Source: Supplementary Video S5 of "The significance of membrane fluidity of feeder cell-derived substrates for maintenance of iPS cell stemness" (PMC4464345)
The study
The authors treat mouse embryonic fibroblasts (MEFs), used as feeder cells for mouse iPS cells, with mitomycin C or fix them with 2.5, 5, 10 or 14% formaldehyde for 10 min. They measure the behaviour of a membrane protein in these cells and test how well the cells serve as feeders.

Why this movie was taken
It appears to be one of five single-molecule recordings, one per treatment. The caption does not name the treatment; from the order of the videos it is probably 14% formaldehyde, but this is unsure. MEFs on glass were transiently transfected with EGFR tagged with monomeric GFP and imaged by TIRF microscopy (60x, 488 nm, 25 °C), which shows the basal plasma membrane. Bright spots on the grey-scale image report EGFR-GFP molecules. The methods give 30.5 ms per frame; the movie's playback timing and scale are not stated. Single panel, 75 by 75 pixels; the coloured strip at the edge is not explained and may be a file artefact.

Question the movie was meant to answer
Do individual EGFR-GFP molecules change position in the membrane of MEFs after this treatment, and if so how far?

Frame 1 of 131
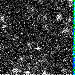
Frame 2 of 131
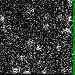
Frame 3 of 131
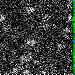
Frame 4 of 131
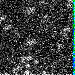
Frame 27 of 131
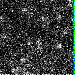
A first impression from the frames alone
Anchored and gliding EGFR-GFP coexist under what the video order suggests is the strongest fixation. Seen: receptors at the far left, left, upper right and lower edge recur in place for the whole movie, while others, especially at the left and right of centre, travel several spot widths. Known: formaldehyde crosslinks protein groups but few lipids, and living cells also have some immobile EGFR. Inference: an EGFR molecule may stay mobile unless it happens to be linked to the cortex or matrix, so tethering would depend on its neighbours as well as on dose. If this is 14% formaldehyde, residual mobility is unexpected; if it is a weaker treatment, partial fixation is ordinary.

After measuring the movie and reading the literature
Moving and stuck receptors in lightly fixed cells
In this chemically fixed cell 8 of 21 followed receptor spots wandered while the rest stayed put, but the movie is probably the weakest formaldehyde dose rather than the strongest, and the paper already plots this mixture.

What cannot be tested comes first. The treatment in S5 is not named in anything available, there is one patch per treatment, and nothing shows the same cell before fixation. The cause of anchoring is therefore untested.

What is seen: anchored and wandering EGFR-GFP spots share this patch. Sites keep their position through all four quarters, with no drift. Of 21 long tracks, 8 leave a 1.5-px radius and 6 leave 3 px. Filtered consecutive frames show a spot leaving the anchored site near (9,26), wandering right and returning. The motion has no detectable direction, so "gliding" should read "wandering".

The first reader's refutation test was blinking. If fixed molecules took turns, the correlation between frames would fade but not widen. It widens from 1.87 to 2.30 px between lags 2 and 8, widens strongly in S4 and not detectably in S1-S3. Simulated static blinkers give 3 of 263 tracks beyond 3 px. The shuffle test is less clean: 56 of 276 shuffled tracks pass 1.5 px and 16 of 276 pass 3 px, so some short excursions may be mislinks. The 3-px count, 6 of 21 against 0 of 75 in S1-S3, is the safer evidence. At 1.5 px S5 does not differ clearly from S1 alone (p = 0.10).

The premise of strongest fixation is unlikely. S4 is live-like (26 of 27 mobile), S5 intermediate and S1-S3 nearly frozen. With an inferred 67-nm pixel, D is 0.124 in S4, 0.024 in S5 and at most 0.0045 in S1-S3; the paper gives 0.105 for mitomycin, 0.037 for 2.5% and below 0.008 for 5-14%. So S4 is probably mitomycin and S5 2.5% (about 78%). Against this, 8 of 21 mobile is well below the paper's 77%, as well as above the 13% at 5%, and simulations show my tracker does not cause the shortfall. Patch variation might, but this is untested. A 5% assignment would make one of the nearly frozen movies 2.5%, which fits worse.

The reader allowed that partial fixation at a weak dose is ordinary. The paper reports it: Fig. 1b draws both kinds of track at 2.5%, and Fig. 2a plots the split at every dose, including about 10% mobile at 14%. Independently, over 70% of LYVE-1 stays mobile after 1% paraformaldehyde. Nothing is left as new.

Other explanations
1. S5 is 5% FA (about 13%). For: 38% lies between 13 and 77%. Against: one of S1-S3 (at most 5 of 32 mobile) would then have to be 2.5%, which fits worse.
2. S5 is 14% or 10% FA with unusual residual mobility (about 6%, of which 14% about 4%). For: simple file order, single patches vary. Against: S4, not S1, is the live-like movie, so the order MMC to 14% fails; D in S5 is above the reported values for these doses.
3. Apparent glides are chains of blinking fixed molecules (about 2% for all the motion). For: 16 of 276 shuffled tracks exceed 3 px. Against: 6 of 21 observed; correlation broadening; static simulations 3 of 263 above 3 px.
4. Drift or focus (below 1%). Against: 0 px drift at static sites.
5. Some anchoring predates fixation (may contribute). For: Fig. 2a shows a few % immobile in MMC; one of 27 S4 tracks is immobile. Against: too few to account for 13 of 21 static tracks in S5. The untreated same cell is not available.

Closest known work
PMC4464345 (source, opened): same receptor, cells and dose series; nothing is left as new. PMC5051640 (opened): nearest independent paper; FRAP of LYVE-1 after 1% PFA alone, >70% mobile, D = 0.07 um2/s, abolished by 0.2% glutaraldehyde; different receptor, cells and method. It describes Tanaka et al. 2010 (Nat Methods, not opened): single-molecule tracking shows membrane molecules diffusing after PFA alone. PMC6288139 (passages opened): cites lateral movement after FA as known. PMC6460894 and PMC3292564: listing only, not opened.

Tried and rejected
Rejected: blinking as the whole cause, drift, duplicated frames, movies sharing a field (mean-image correlations at most about 0.12 in size), directed gliding. Withdrawn: my earlier statement that shuffled frames give no long tracks, and that tracker bias explains 38% against 77%. Not decisive: pair-distance excess in S5; mean-subtracted correlation at long lags. Confinement of roaming spots was not tested.

